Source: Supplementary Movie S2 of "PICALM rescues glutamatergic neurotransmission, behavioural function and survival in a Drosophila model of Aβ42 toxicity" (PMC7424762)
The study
The authors express the human Aβ42 peptide in fly neurons and test how the fly PICALM homologue, lap, bears on its toxicity and on glutamate signalling between neurons.

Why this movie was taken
It is one of a set of live recordings comparing larvae with the reporter alone, with Aβ42, with lap, or with both. The file has no caption or labels; from its number and the text it should be the Aβ42 larva (UAS-Aβ/+; D42-Gal4/UAS-iGluSnFR). An intact second-instar (L2) larva is held under a cover glass in halocarbon oil. D42-Gal4 drives iGluSnFR, a sensor of extracellular glutamate, in motor neurons (shown green; brighter when glutamate rises). A single confocal plane of the ventral nerve cord is filmed, stated as 0.92 frame/s. The file has 600 frames. No clock or scale bar.

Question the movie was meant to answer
What does spontaneous glutamate signal look like in the nerve cord of an Aβ42-expressing larva: where, when, how strong and how often does it change?

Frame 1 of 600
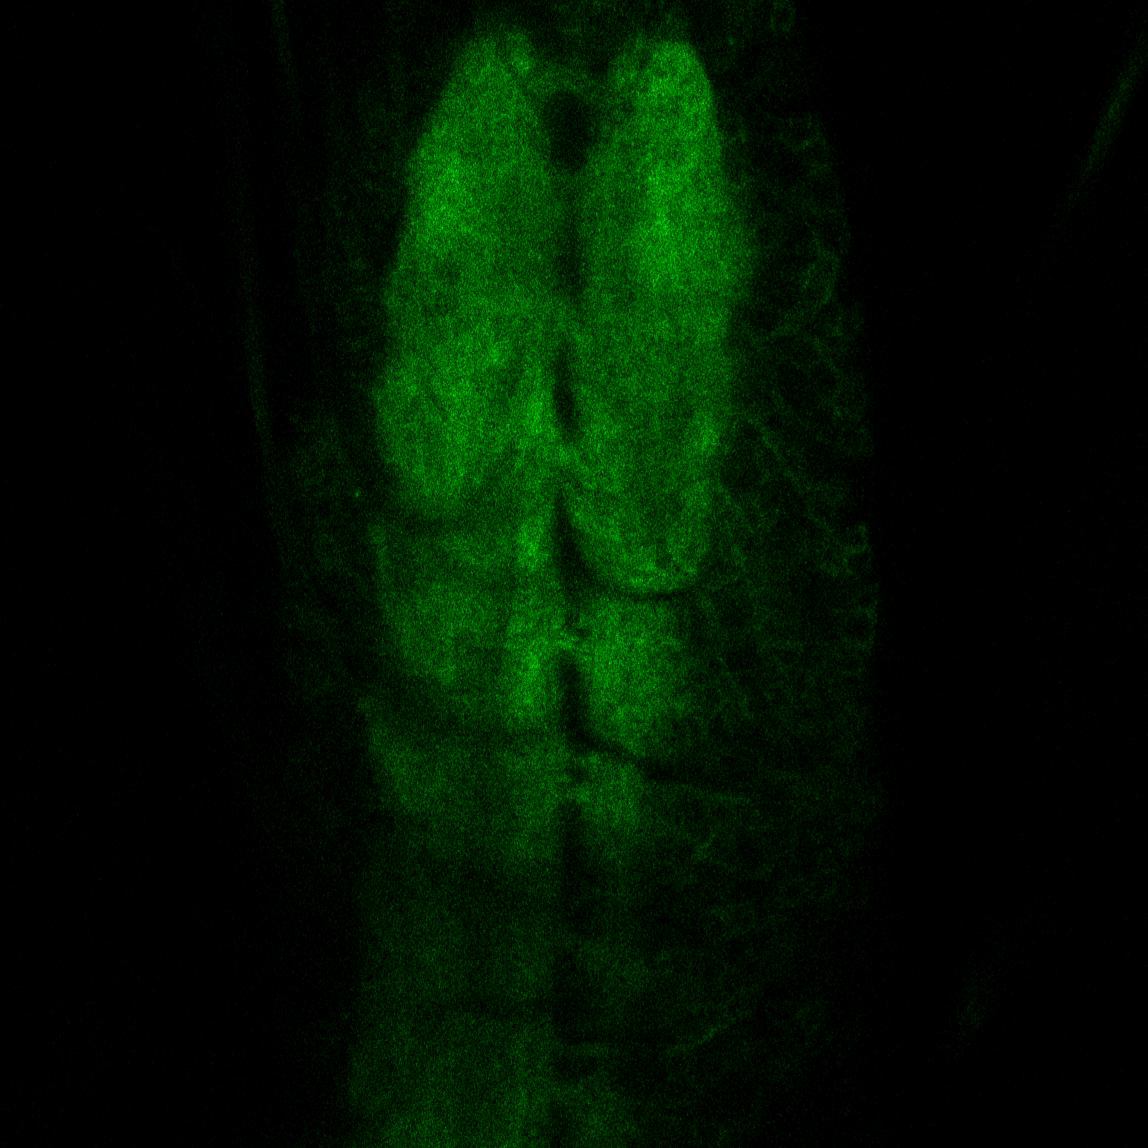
The ventral nerve cord holds the circuits that make a larva crawl. Its paired neuropils, joined by commissures across the midline, show here as two columns of dense signal. The motor neurons extend dendrites into this neuropil and carry iGluSnFR on their outer surface, so they report glutamate arriving in the space around them. The fainter mesh flanking one column is probably cortex, where sensor-bearing membrane outlines dark cell bodies. The dark bands crossing the columns may be tracheae.

In other work on fly larvae, acetylcholine provides most fast central excitation. Glutamate comes largely from interneurons and inhibits motor neurons, most likely through glutamate-gated chloride channels [PMC4559423]; astrocytes express the transporter EAAT1, which crawling requires [PMC8970671]. Crawling circuits are active segment by segment, so release can appear as brief waves along the cord. The recording asks how often, where and how strongly glutamate rises when these motor neurons also make Aβ42.

For now the outer neuropil nearest the rounded tip, almost certainly the posterior end of the cord, is brighter on both sides than the rest. This could be a glutamate rise in progress or simply denser sensor there; one frame cannot separate them. The dimmer far segments may lie out of the focal plane. Any Aβ42 effect must be judged from later changes and against control larvae.

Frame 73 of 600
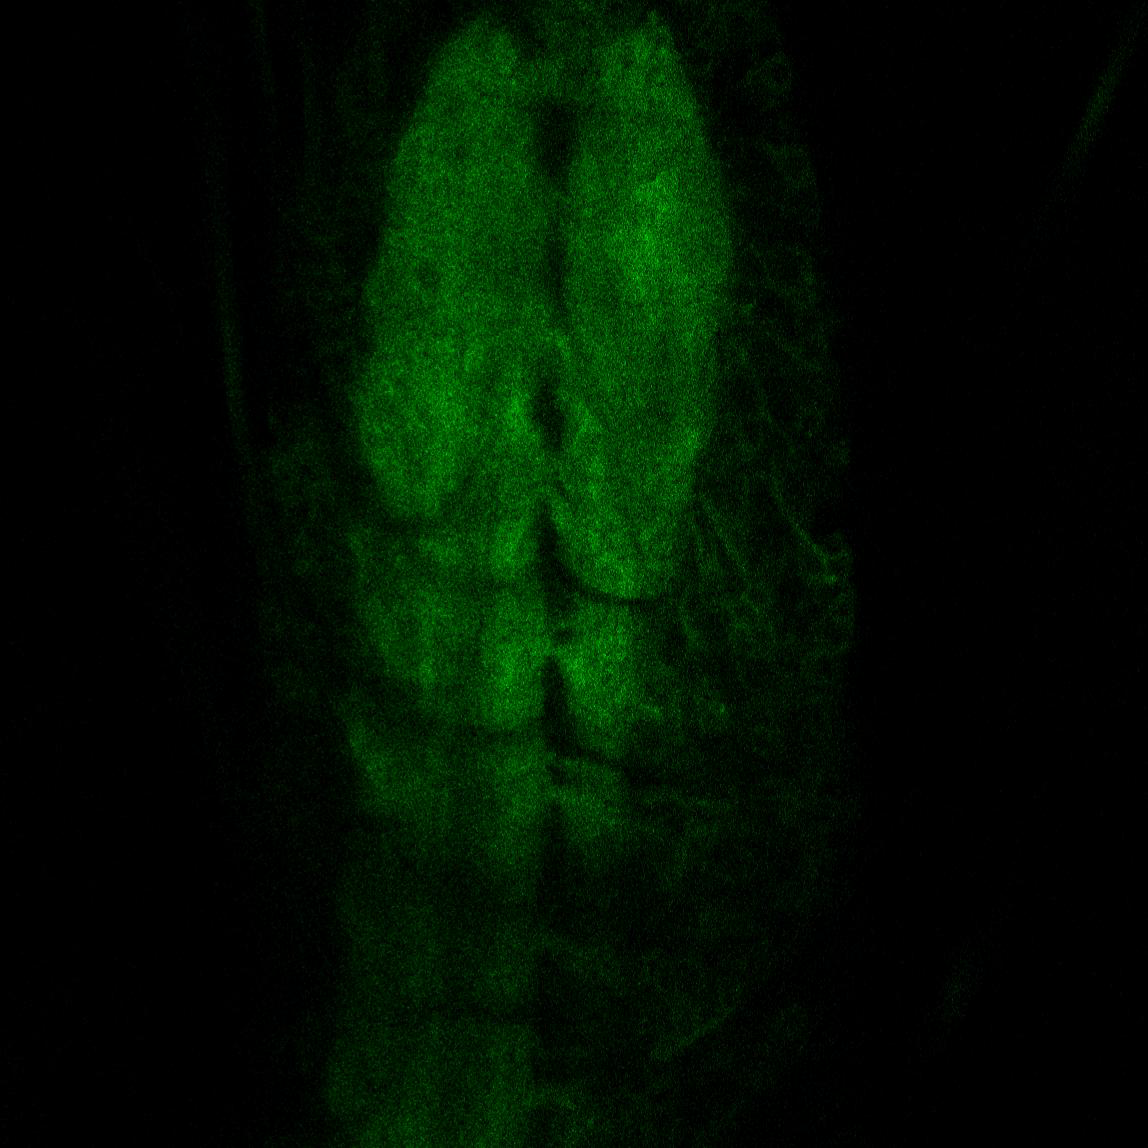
Glutamate release sweeps along the cord toward the rounded tip twice. At frames 21 to 29 lateral sites on both sides light up in turn: the segments farther from the tip first (23 to 26), then the patch and rim nearer it (26 to 27), and the tip neuropil last (28). The same order repeats at 51 to 55. The cord keeps its place during each run and five levels brighten in sequence, so focus explains this poorly. Segmental interneurons recruited one after another would produce it.

If the tip is posterior, this is the direction of backward-crawling waves, which the isolated larval nerve cord also makes spontaneously [PMC4637366]. Each step takes about one frame per segment, roughly 1 s.

The outer tip neuropil that was bright in frame 1 dims by frame 3, so the recording probably opened at the end of another rise. It brightens again on both sides at 63, without spread along the cord. Between events the neuropil returns to a similar diffuse level, consistent with uptake. The cord also drifts lengthwise and sideways, probably through body movement, so weak events may be missed. No Aβ42 effect can be inferred from this larva alone.

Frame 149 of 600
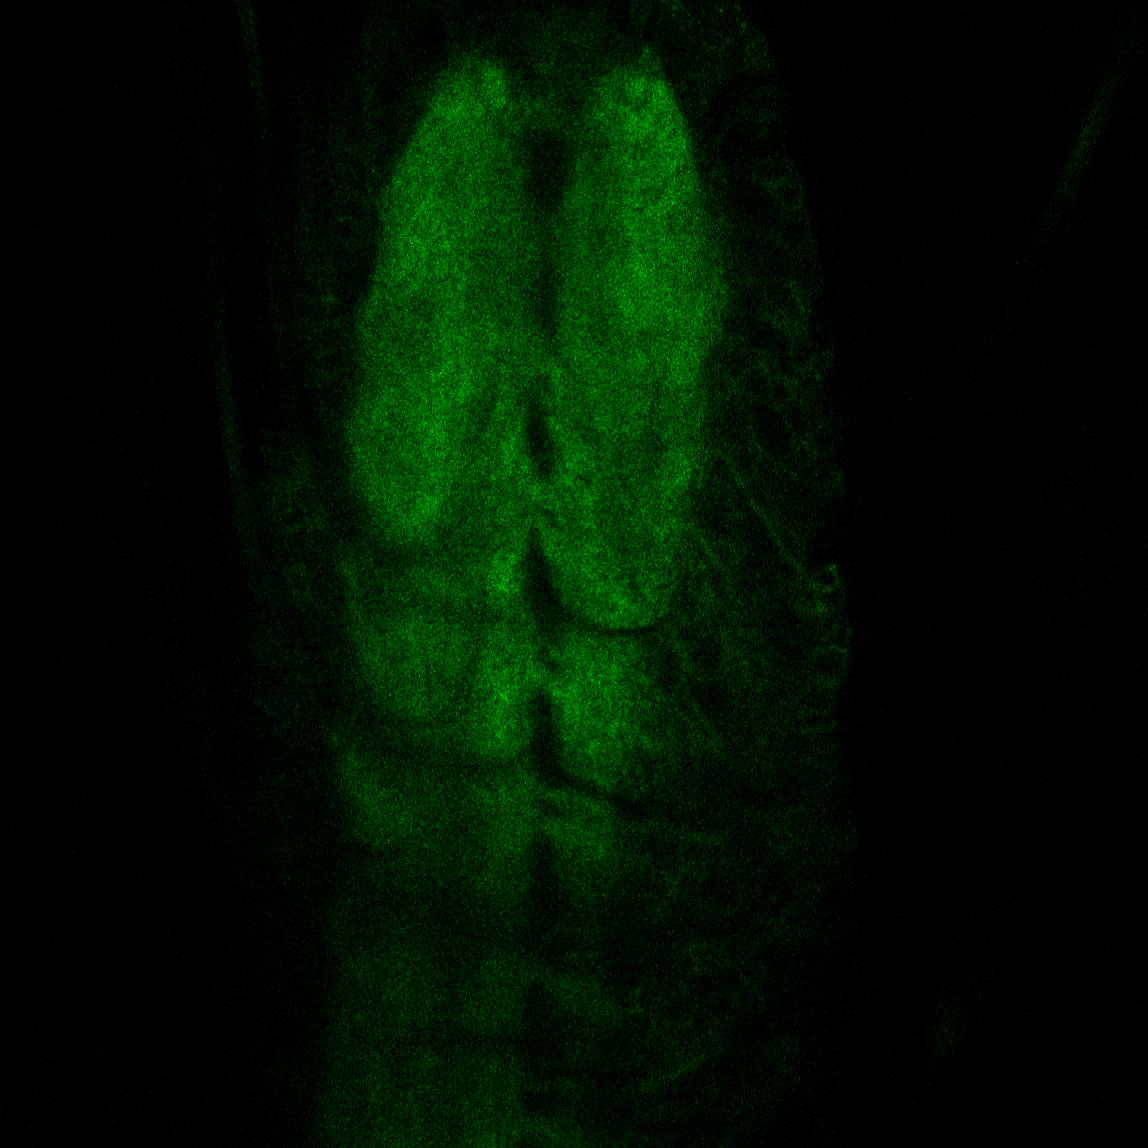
Glutamate release now sweeps the other way, from the rounded tip along the cord, three times. Before each run the tip neuropil brightens on both sides; a compact lateral patch near it then lights up (frames 95, 108, 132), followed by the next patch (97, 109, 134) and a third (97, 110, 135), while a thin lateral rim brightens on the other side. The second run goes farthest, reaching the segments beyond the dark bands by 112 to 114. Segmental interneurons recruited in sequence would drive motor dendrites on both sides in this order, with glial uptake ending each pulse within a few frames. If the tip is posterior, this is the direction of forward-crawling waves [PMC4637366].

At the third patch the lateral signal rises by about half while the medial neuropil beside it barely changes. The cortical mesh alters slightly with each run, so the cord probably moves a little in depth, but a focus shift would not light neighbouring patches one after another. The compact patch and thin rim may differ because the plane cuts the cord obliquely.

The tip also brightens alone at 84, 89 and 127 without a spread, perhaps as failed starts, and is rising again by 145 to 149. Whether Aβ42 alters these events needs control larvae.

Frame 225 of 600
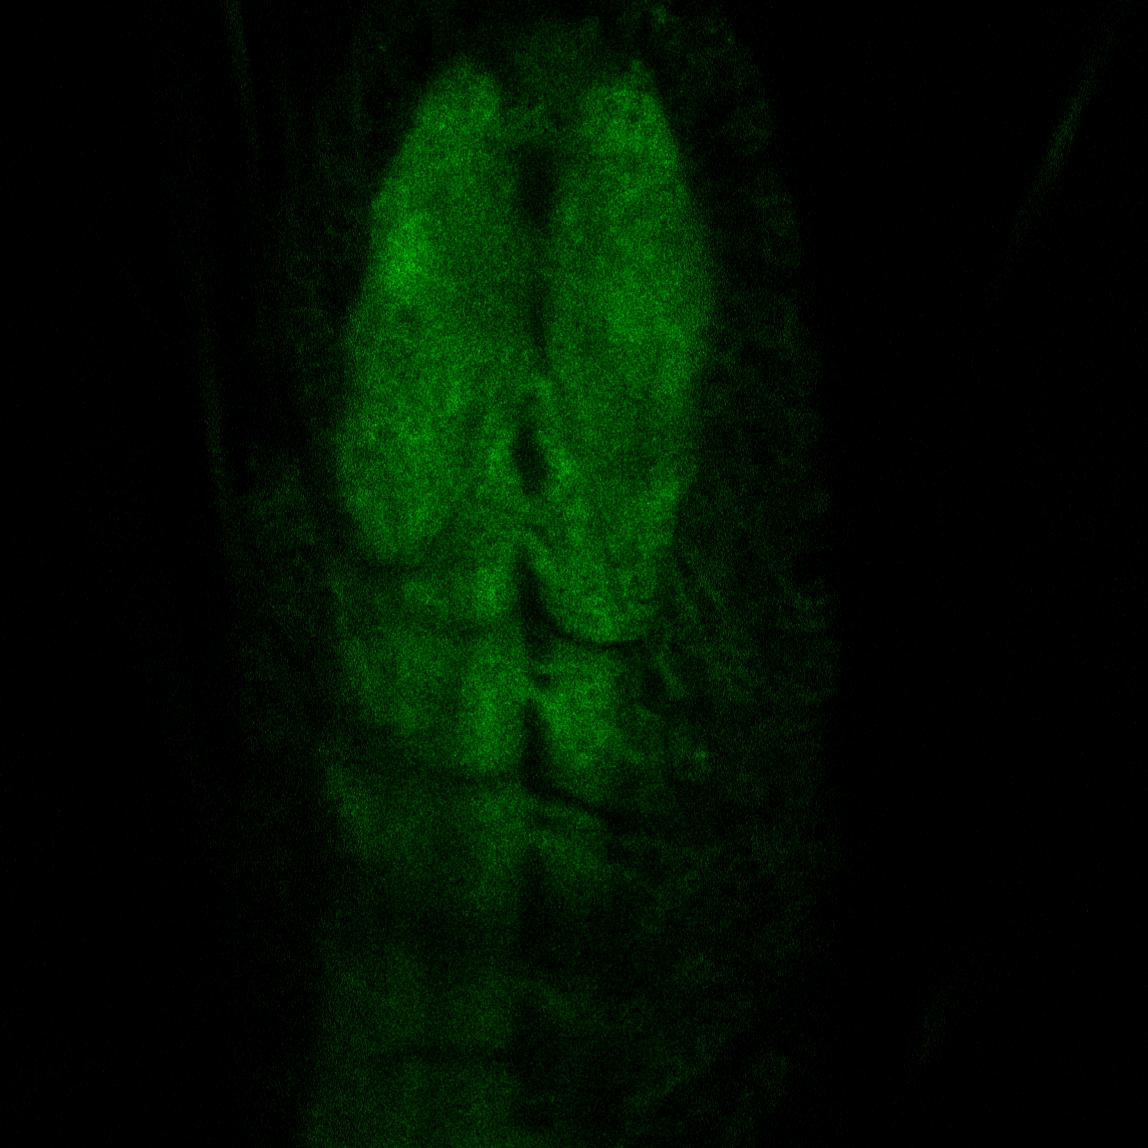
Two more glutamate waves run from the tip along the cord, and later one runs back toward it. From frame 149 to 157 the lateral patches light up in turn (151, 152, 153) and the far segments follow at 155 and 157, with the opposite rim joining. A second wave starts at 168 to 170 and weakens at the third patch by 174, so it fails partway. The tip then brightens on both sides at 183 to 190 without spreading.

After a body movement at 195 the neuropil is quiet until a wave arrives from the far segments: they brighten at 218 to 219, the patch and rim at 220, the next patch at 221, and the tip on both sides by 222. Interneurons are therefore probably recruited in either direction in the same larva, as the isolated nerve cord does when it produces forward and backward motor waves [PMC4637366]. Here the wave toward the tip covers about one segment per frame; those away from it are slower.

The compact patch bright on one side at 225 comes just after this wave passed the same site. It is probably its tail or a brief local pulse. Between events the neuropil returns to a similar diffuse level, giving no sign of lasting glutamate build-up.

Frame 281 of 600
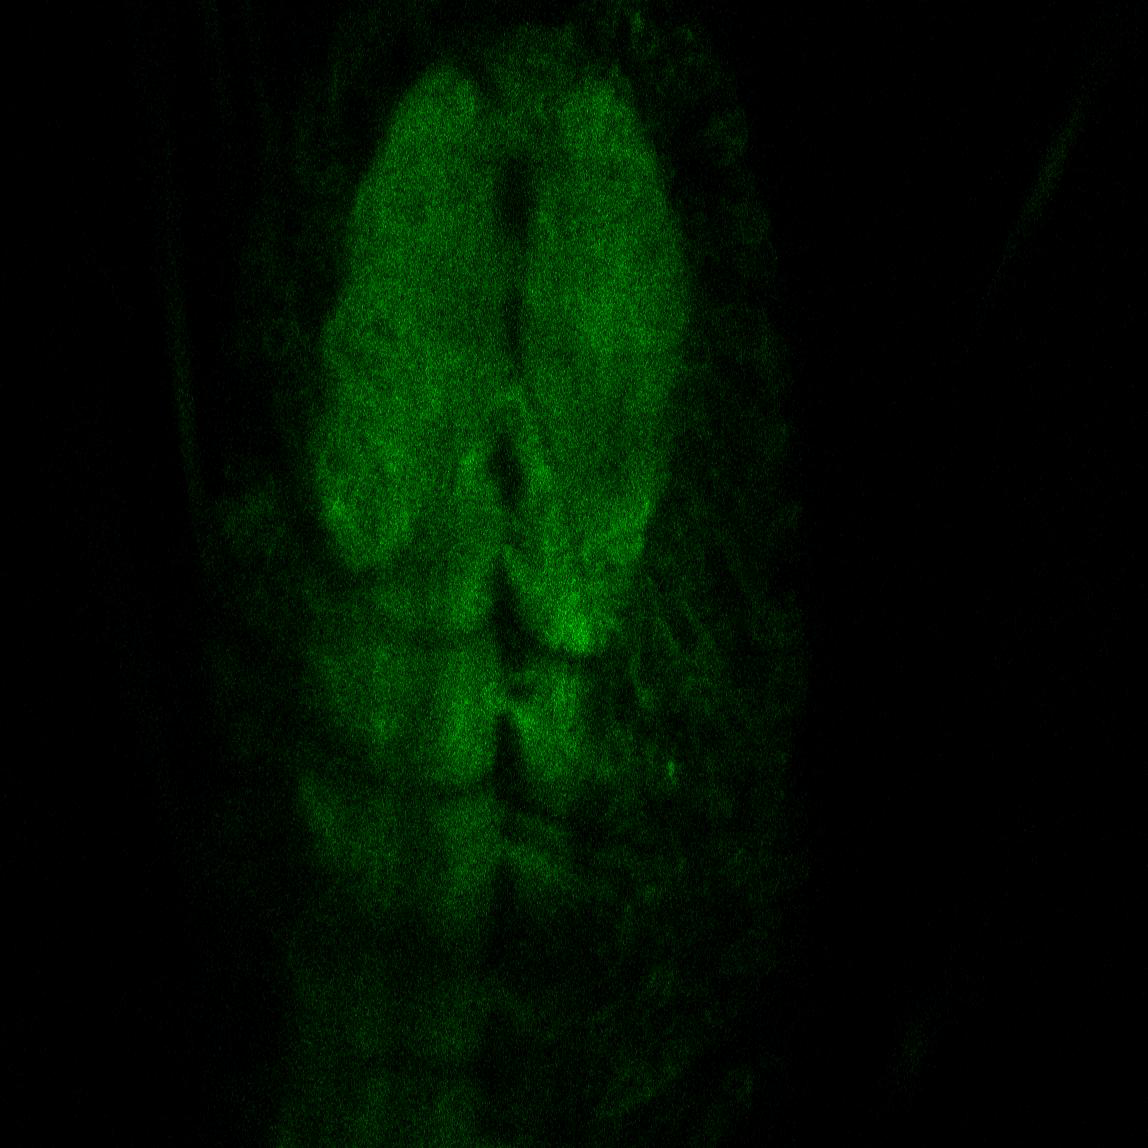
The neuropil passes through a long spell without waves and then receives a weaker glutamate wave running toward the tip. The patch seen at frame 225 fades within a few frames, and no focal rise follows until 268. Meanwhile the whole cord is repeatedly jerked toward its rounded tip and back, around 229, 237, 250 and 265, probably by body-wall movement. Large displacement with no lateral flash shows that movement alone does not create these signals.

At 269 to 270 a patch well away from the tip brightens on one side. By 271 to 272 the tip end of the same column is bright, with weaker rises along the outer half of the other column, and all have faded by 274. The order favours interneurons recruited toward the tip, although the run is weaker and more one-sided than the earlier waves; an oblique plane could hide its partner.

After another body movement at 278, the same far patch brightens again by 281, so a further event may be starting. The diffuse level stays similar, so there is still no sign of glutamate build-up.

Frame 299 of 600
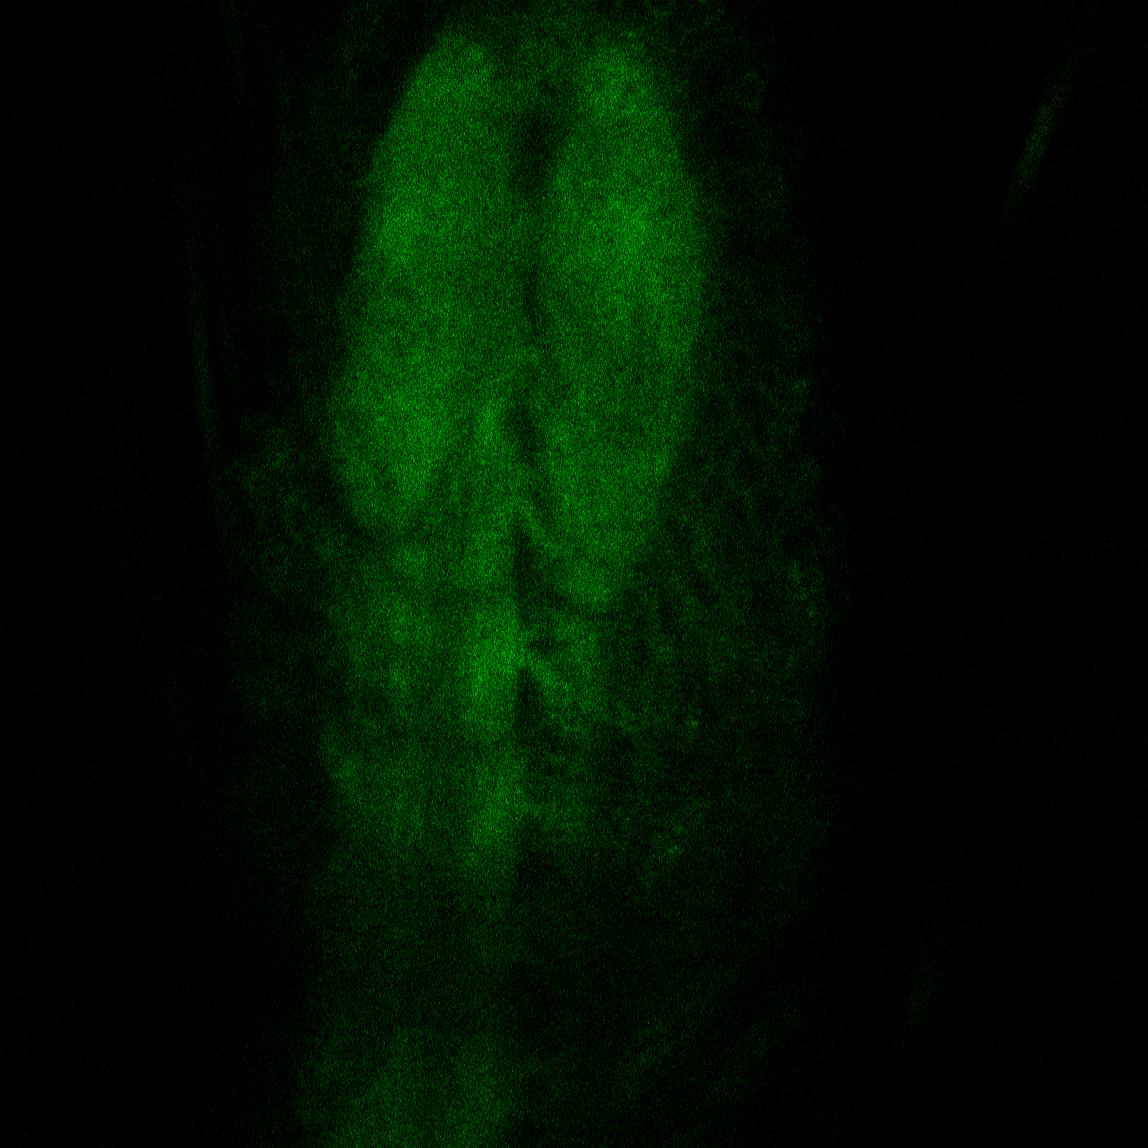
A glutamate wave reaches the rounded tip and ends quickly. The far patch that was brightening at frame 281 peaks at 282, then fades as the tip neuropil brightens on both sides at 283 to 285 and the patch nearest the tip lights up on the opposite side at 285. All of it is dim by 287, consistent with uptake or diffusion clearing each pulse.

This repeats the order seen about 12 frames earlier, again without much signal in the segments between, so activity probably passes toward the tip more weakly or partly outside this plane. If the tip is posterior, this is the direction of backward-crawling waves in other larval work [PMC4637366]. Two separate local pulses remain possible.

The neuropil then stays diffuse through 297. At 298 the cord is thrown toward its tip and sideways, probably through body movement. Its commissures and dark bands blur by 299, so the altered medial and lateral brightness cannot be read as glutamate change.

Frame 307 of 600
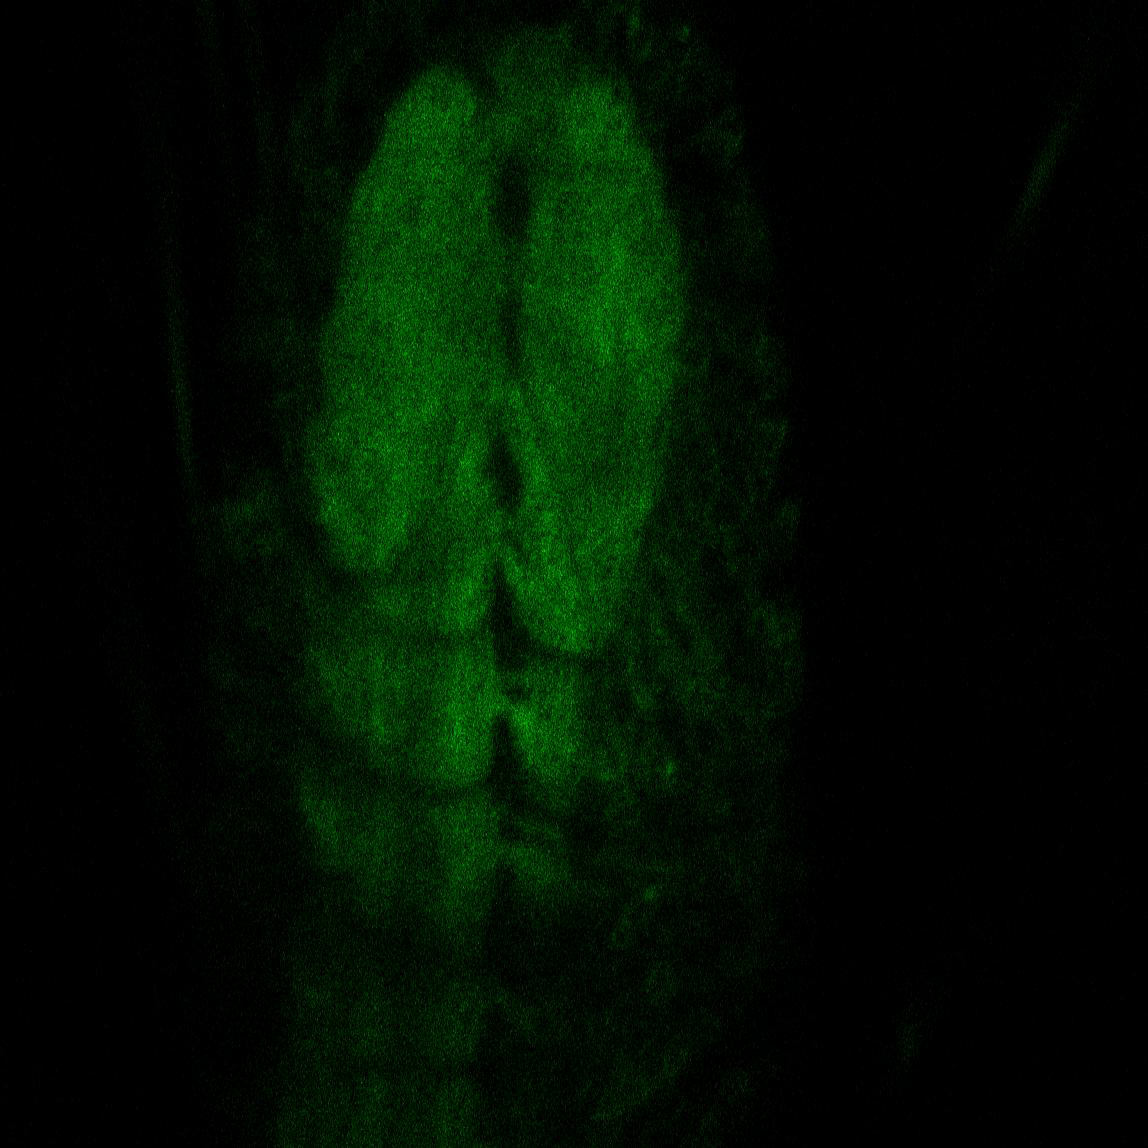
The larva probably makes another body movement that pushes the nerve cord around, with no clear pulse of glutamate in the neuropil. The cord blurs through 302, then sharpens abruptly at 303 as the cortical mesh and midline commissures reappear together. It then slides lengthwise, away from the rounded end, through 307. Columns, commissures and dark bands move together, so this is displacement of tissue, not activity travelling between segments.

Motor neurons must fire to drive body-wall contraction, yet their dendrites show no focal rise at the lateral sites that flashed earlier. That adds to the evidence that movement alone does not create those flashes, although the blur could hide a weak one. Small bright spots beside the midline at 303 and 304 appear as the fine structure sharpens and soften by 307, so they are probably sensor-rich membrane passing through focus. The diffuse level stays similar, again with no sign of glutamate build-up.

